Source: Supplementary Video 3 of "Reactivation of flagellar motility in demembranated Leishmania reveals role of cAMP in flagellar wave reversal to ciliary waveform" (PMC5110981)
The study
The authors strip the membrane from cultured, wild-type L. donovani promastigotes (the flagellated form) with detergent, supply ATP, and test what controls the beating of the flagellum.

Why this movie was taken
It is part of the basic test of the method. Cells were treated with 0.1% Triton X-100 for about 30 s in a reactivation medium, then ATP was added to 1.5 mM in the same dish at room temperature (about 24 °C). No cAMP or inhibitor is mentioned for this movie. It is a single-panel, wide-field view of many cells in transmitted light (differential interference contrast, 40X); there is no fluorescent marker, so grey levels do not report any molecule. Each cell has a body and one flagellum. Scale bar 50 µm. No clock is printed. The legend gives playback as 1/20 of real time at 10 frames per second, but the methods give 15–20 frames per second for wide-field recordings, so the true frame interval is uncertain.

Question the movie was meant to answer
What do detergent-extracted cells do once ATP is present: do they move or not, and if they move, in what manner and with which end in front?

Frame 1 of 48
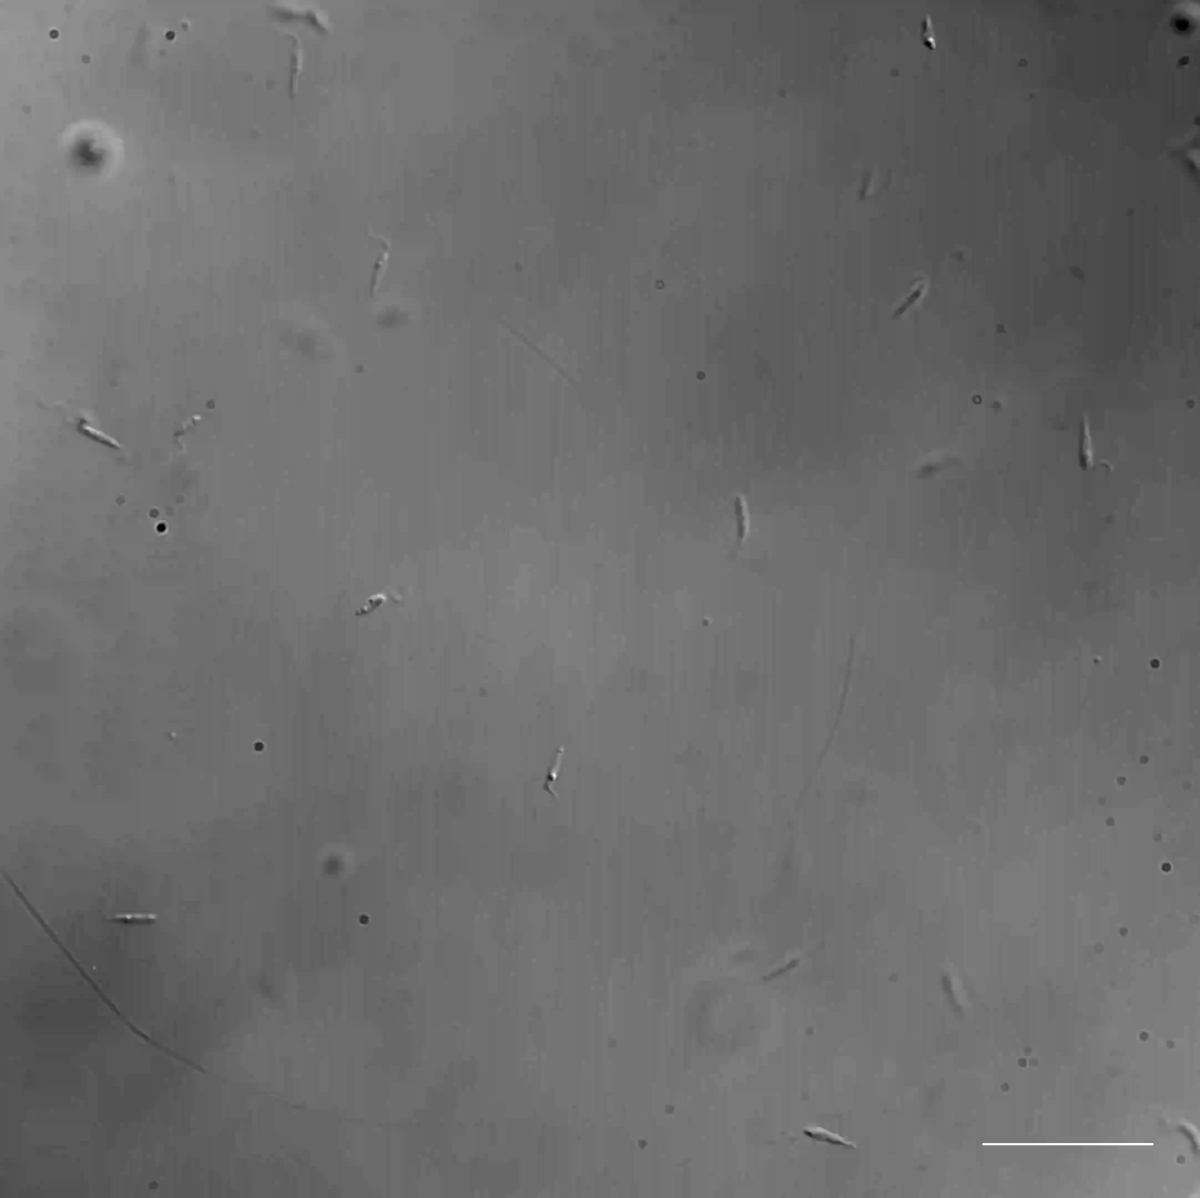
These are Leishmania promastigotes turned into permeabilised "models": detergent has opened the membrane, while the microtubule skeleton should remain. A corset of microtubules under the membrane holds the body's spindle shape, which fits the slender bodies, roughly 10–15 µm long, still seen here. The single flagellum emerges from the anterior end and contains a 9+2 axoneme flanked by a paraflagellar rod. Dynein motors on its doublets burn ATP to slide them, and the structure converts sliding into bending. In living promastigotes, symmetrical waves usually run from tip to base and pull the cell flagellum-first; asymmetrical base-to-tip beats mainly turn it.

Extraction should wash out the cell's own ATP and soluble regulators, so added ATP tests whether the remaining machinery can beat by itself, and in which direction.

At this moment several cells keep both body and flagellum: one has a wavy flagellum continuing from its body, another a faint one trailing off one end. Some bodies look lumpy, probably from uneven extraction, and on others no flagellum can be resolved. Blurred cells lie at other depths, perhaps suspended and free to swim. A curved flagellum in one still image could be beating or simply fixed in a bend, so reactivation cannot yet be judged.

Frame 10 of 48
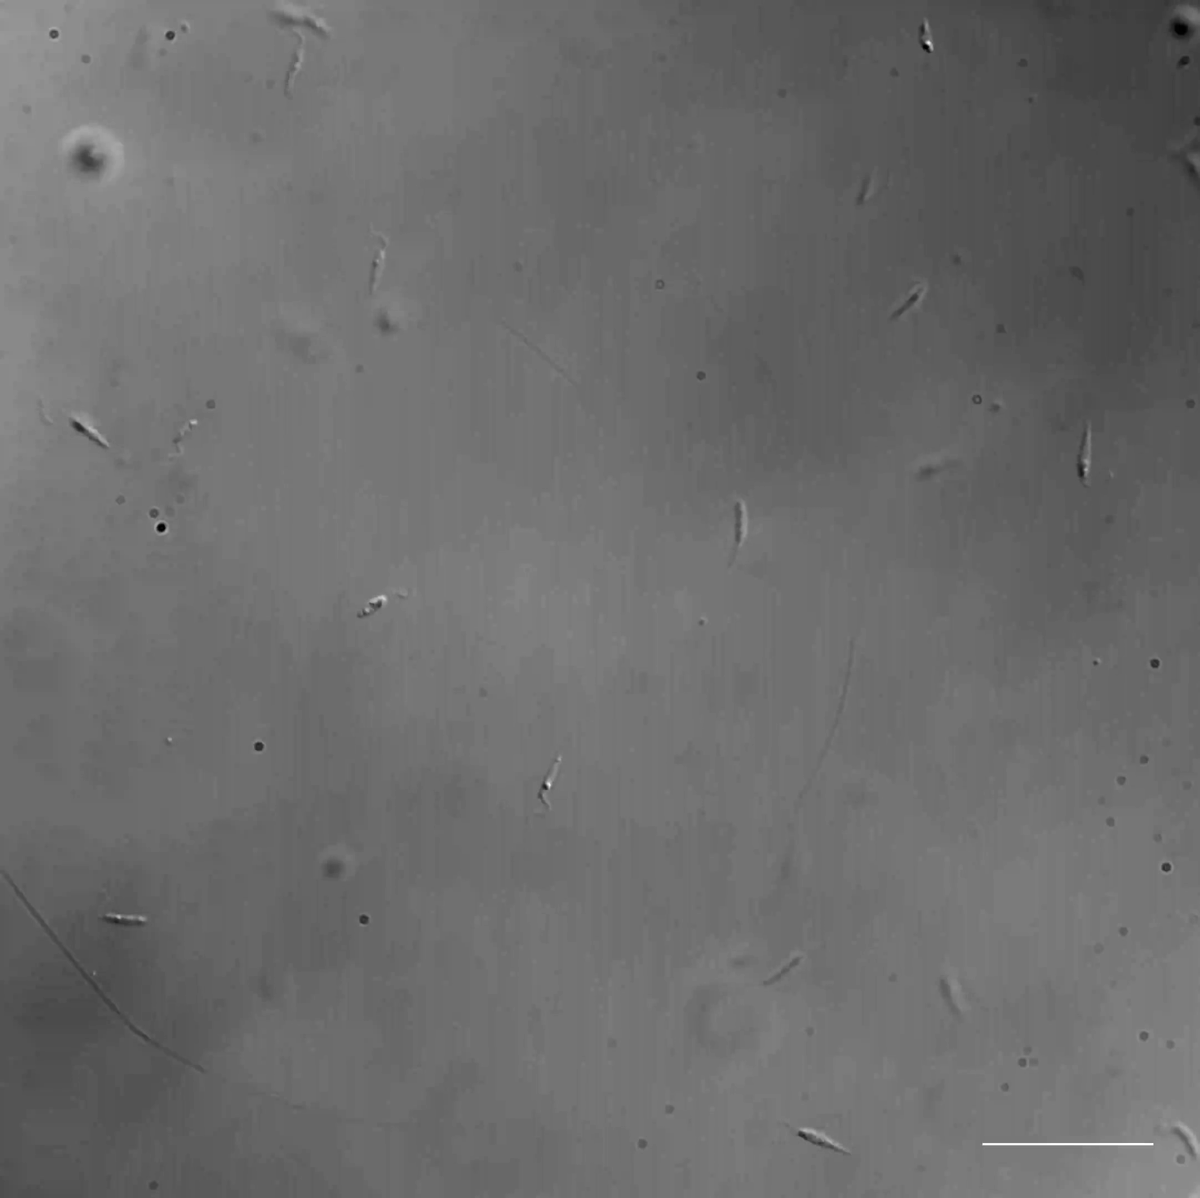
Several models are beating: with ATP supplied, dynein can evidently still bend axonemes in extracted cells. The cell at the left swings its body to a shallower angle and back to a steep one, while its flagellum changes shape; a cell near the scale bar rocks similarly. With almost no inertia at this scale, a body should counter-rotate against each bend of its flagellum, so reversing tilts fit beating better than passive tumbling.

Progress is small, but where a flagellum is clear, it is mostly ahead. The left cell advances about 3 µm toward its flagellar end, and a cell below the centre does so in another direction, whereas loose particles shift only about 1 µm. The lumpy cell hardly leaves that drift, though its flagellum alters slightly. Flagellum-first motion suggests tip-to-base waves, but the interval holds only three different images, far too few to resolve wave direction. Extracted cells of this preparation filmed without ATP keep their flagellar curves and nearly constant body angles while they drift together, so the differing headings and rocking here fit reactivation rather than flow.

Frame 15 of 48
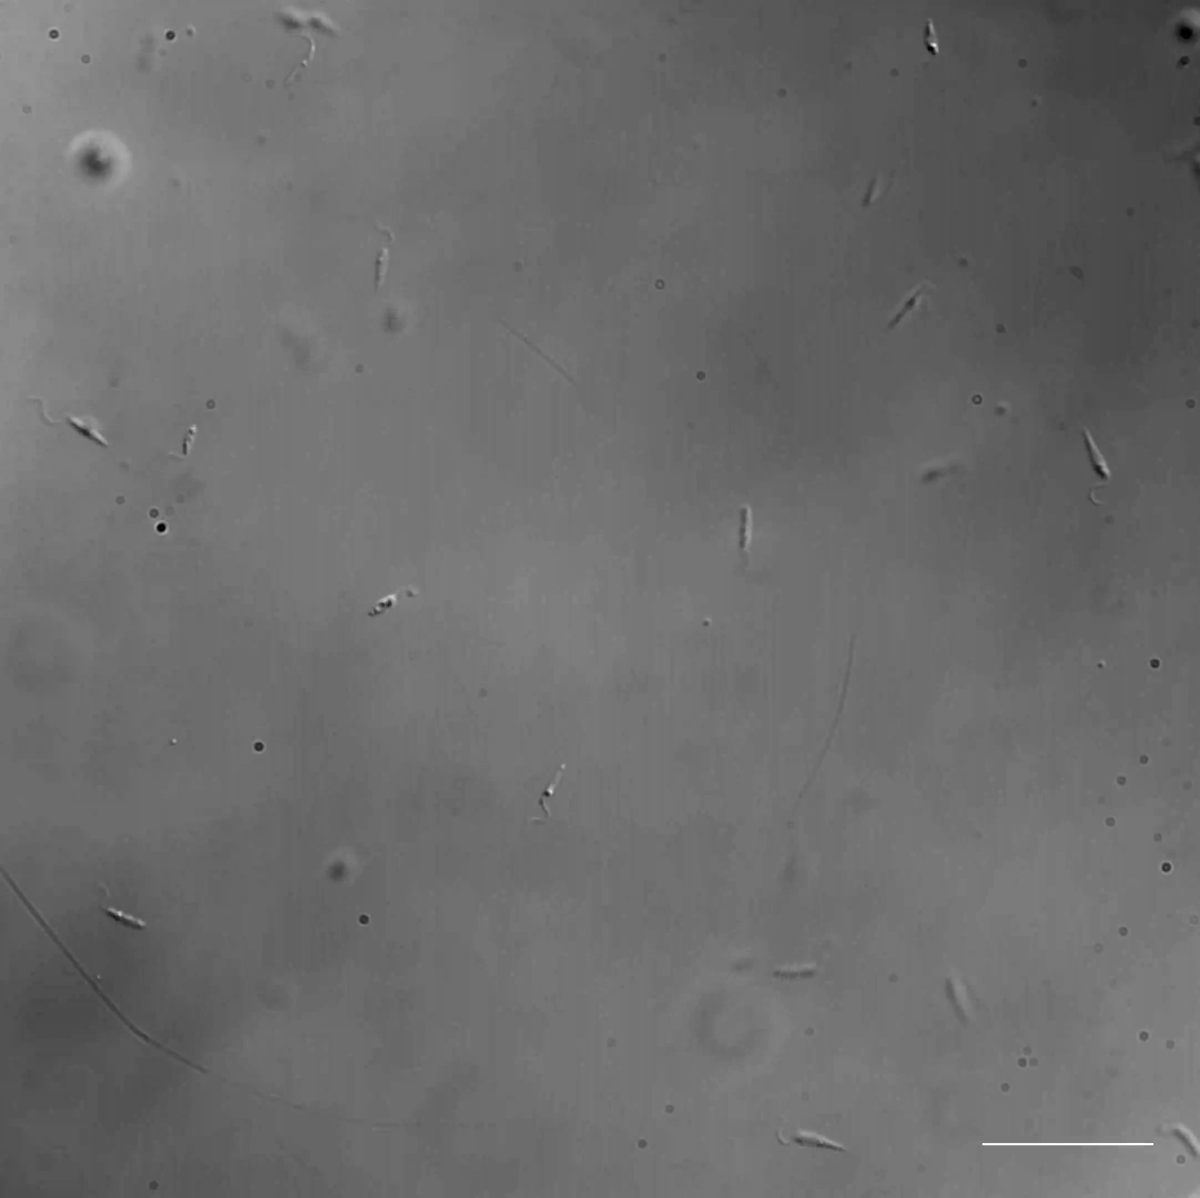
The models keep beating, and their own thrust now separates from the drift of the fluid. Loose particles shift together by about 1.5 µm toward the right side of the field, yet the left cell, whose flagellum points upstream, holds its place or edges forward. It must therefore be swimming flagellum-first against the flow, which strengthens the earlier reading. The cell below the centre moves about 2.5 µm, mostly toward its curved flagellum and across the drift. The lumpy cell travels about 3 µm, roughly 2 µm of it its own and toward its flagellum.

The beat also swings the bodies. The upper-left cell leans over, then straightens as its flagellum changes from a sharply stepped curve to a rounder one. The cell near the scale bar flattens and partly tilts back. The far-right cell swings by about 25–30° while its flagellum, earlier curved away on the opposite side, is drawn into a strong hook beneath the body's front. This fits counter-rotation against each bend, though some turning could be steering by asymmetrical bends. Wave direction and beat rate stay unresolved, because only a few different images fall in this interval, so tip-to-base propagation remains an inference from the flagellum-first movement.

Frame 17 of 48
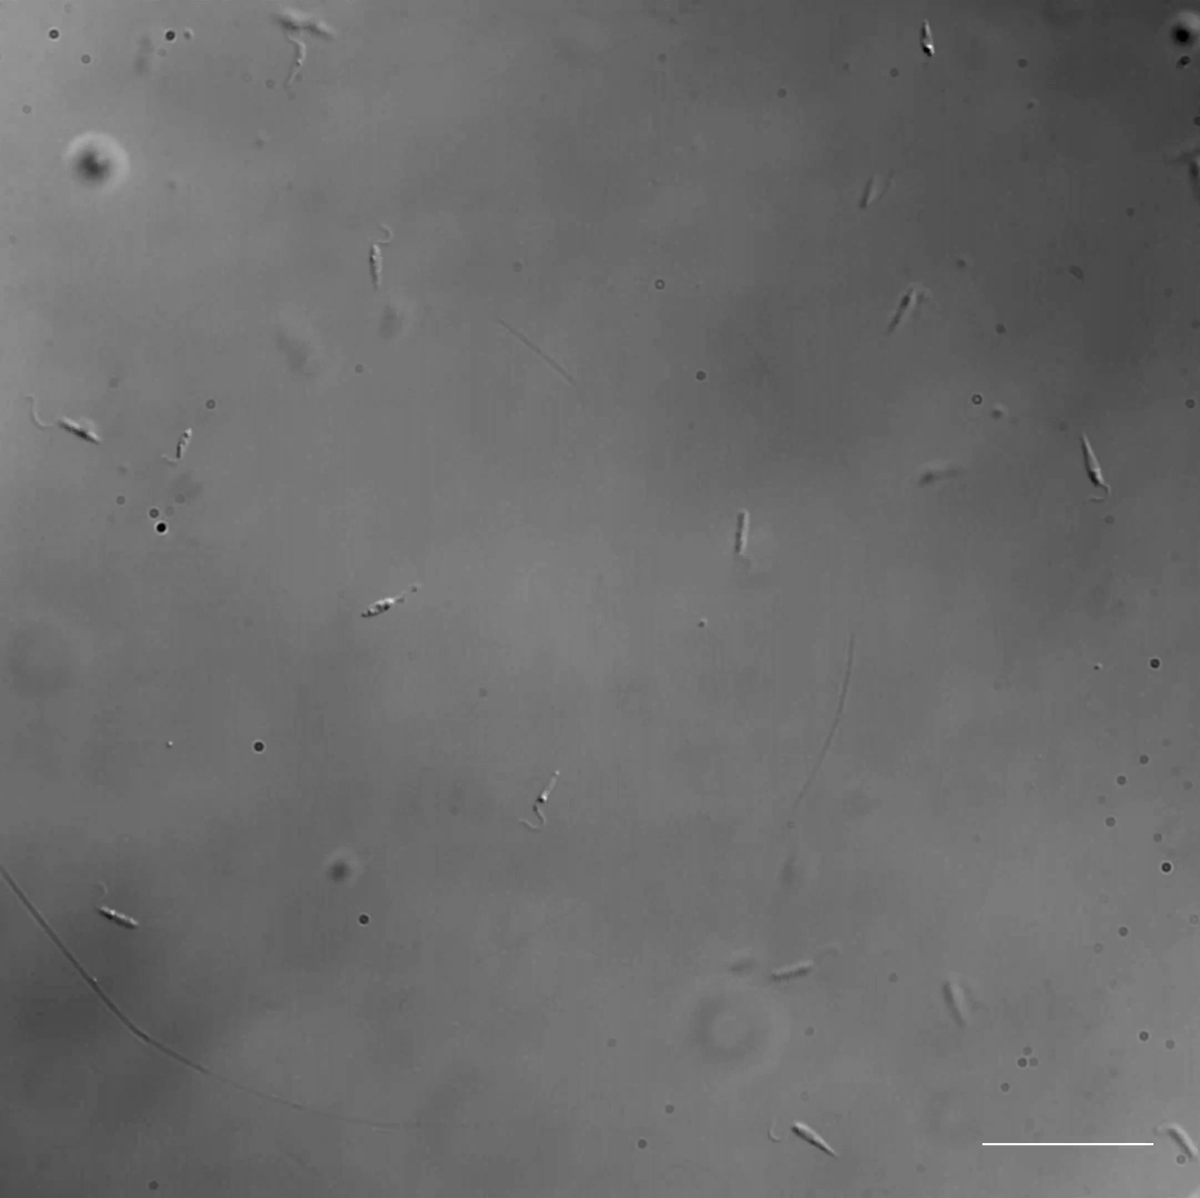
The models go on beating and rotating, and each gains only a micrometre or two of its own. The drift reported earlier has reversed: loose particles now slip about 1–1.5 µm back toward the left side, while specks stuck to the glass stay put. Much of the cells' shared shift is therefore moving fluid. Beyond it, the left cell still edges toward its flagellum by perhaps 2 µm, now partly helped by the flow, and the far-right and below-centre cells move toward theirs, in a different direction. Keeping a flagellum-first bias after the flow reverses supports real thrust.

The upper-left cell shows the clearest coupling: its flagellum hooks to one side while the front of its body swings to the other, as force-free bending requires. The cell near the scale bar tilts steeper again, so its rocking reverses. The lumpy cell's flagellum now appears nearly straight, so it too probably still bends. One image is nearly repeated, so beat rate and wave direction remain unreadable.

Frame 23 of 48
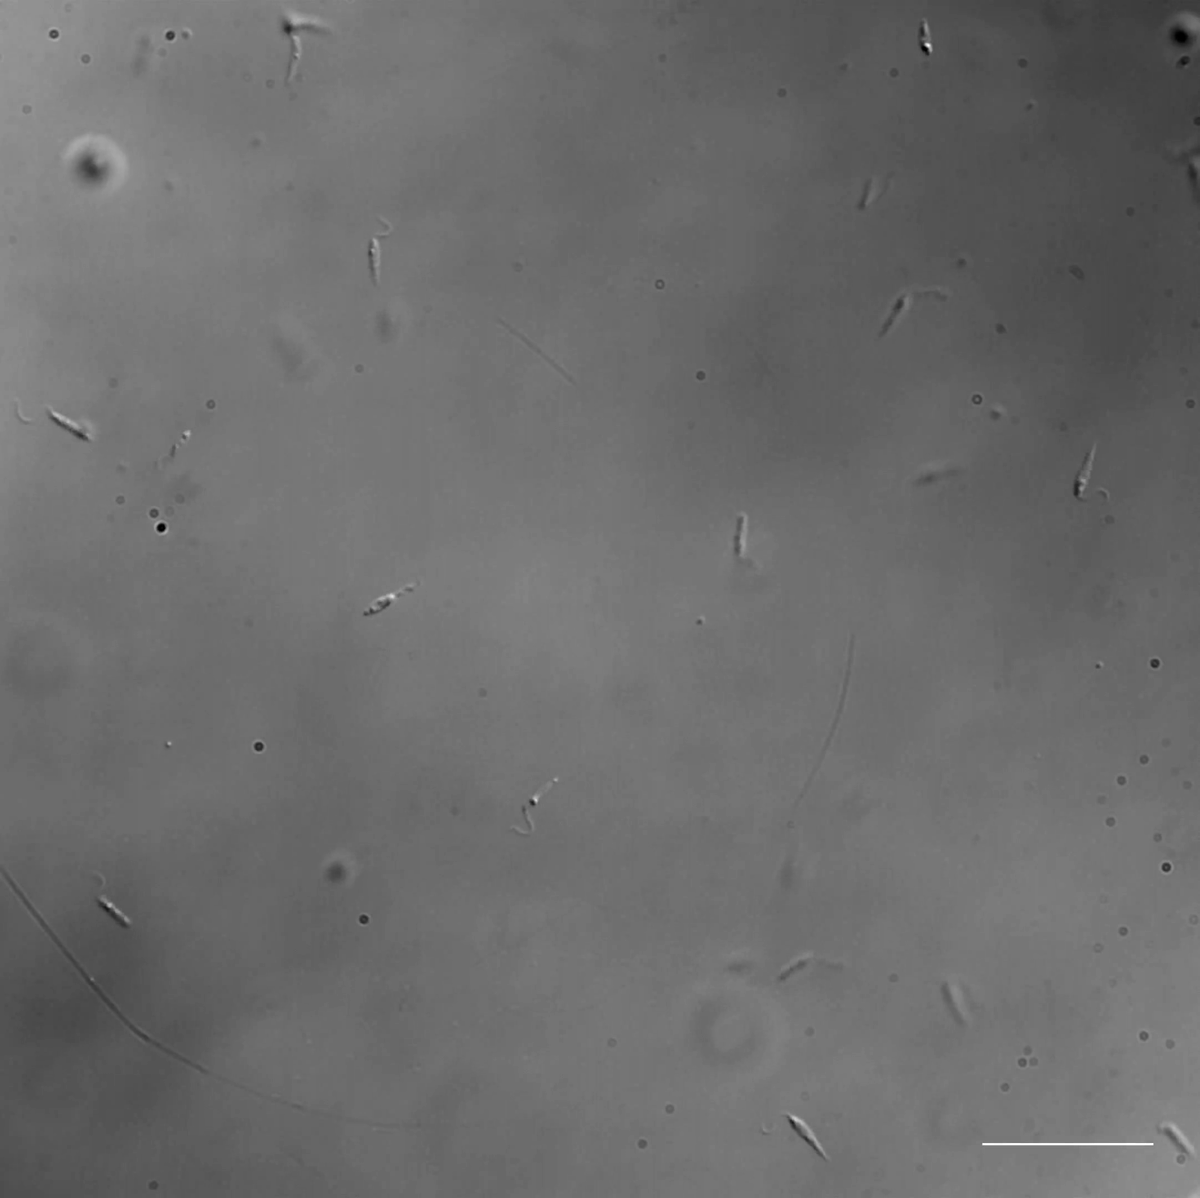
The models keep swimming flagellum-first, and several headings now agree. Loose particles slip only about 0.5–1 µm, whereas the left cell advances nearly 4 µm toward its flagellum, partly with that drift. The far-right, lower-left and below-centre cells each move roughly 2 µm toward their own flagella in different directions, so the thrust must come from each axoneme.

The far-right cell makes the largest turn: its body swings about 30° through upright over a few frames while its hooked flagellum reaches further to one side, as torque balance predicts. The lower-left cell and the one near the scale bar also steepen. The upper-right cell extends its flagellum sideways while its body shifts slightly backward, probably recoil within a beat, so not every displacement is forward.

The upper-left cell keeps a similar hook yet edges forward, perhaps because it was sampled at similar beat phases. Turning mixed with short advances suggests uneven, asymmetrical bending in some models, but wave direction is still unresolved.

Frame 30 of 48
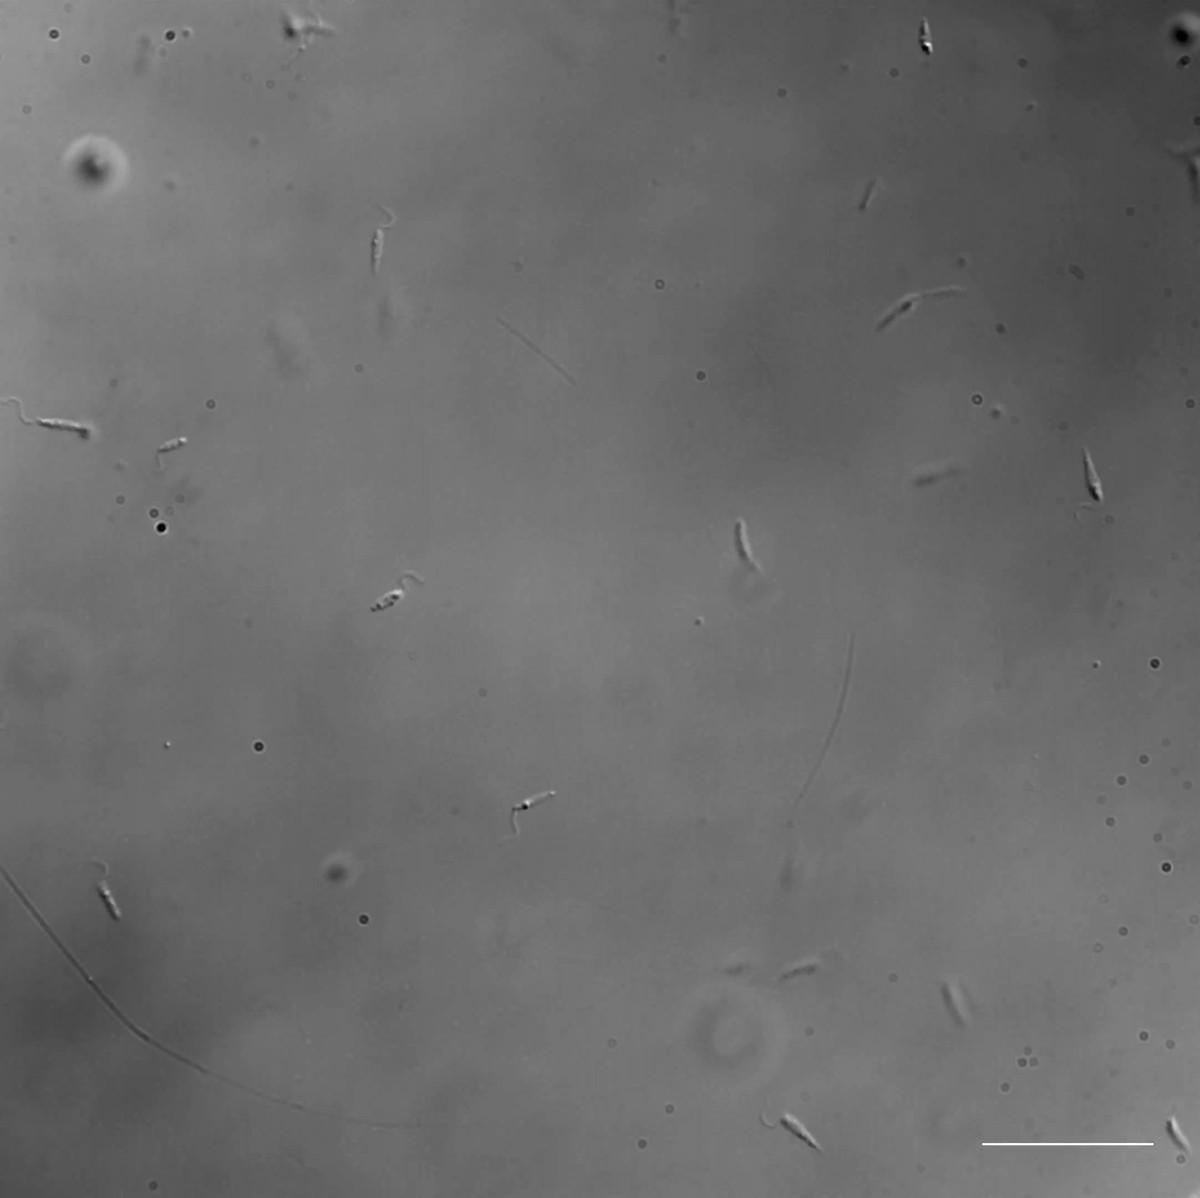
The axonemes bend back and forth instead of holding one curve, and the bodies rock with them. The far-right cell shows this best: its flagellum passes from a hook on one side, through an extended shape, to a hook on the other, while its body swings back through upright by roughly 30°. Its large turn in the last interval was therefore mainly rocking, not lasting reorientation. The cell near the scale bar likewise flattens, then steepens. Living Leishmania beat at about 20–25 Hz when swimming (PMC7595685), close to or above a 15–20 frames-per-second camera rate, so these slow swings may be widely spaced samples of many beats rather than one cycle.

The lumpy cell's flagellum curls from nearly straight into a hook, confirming that it still bends. The central body tilts by some 20° as a blurred, looped flagellum shifts at its leading end. Net swimming stays flagellum-first: the upper-left and lower-left cells gain about 3 µm, the below-centre cell 2–3 µm in another direction. The left cell turns some 20° but advances only 1–2 µm, and the upper-right body swings toward its extending flagellum, so some beats mainly reorient the cell. Wave direction remains unreadable.

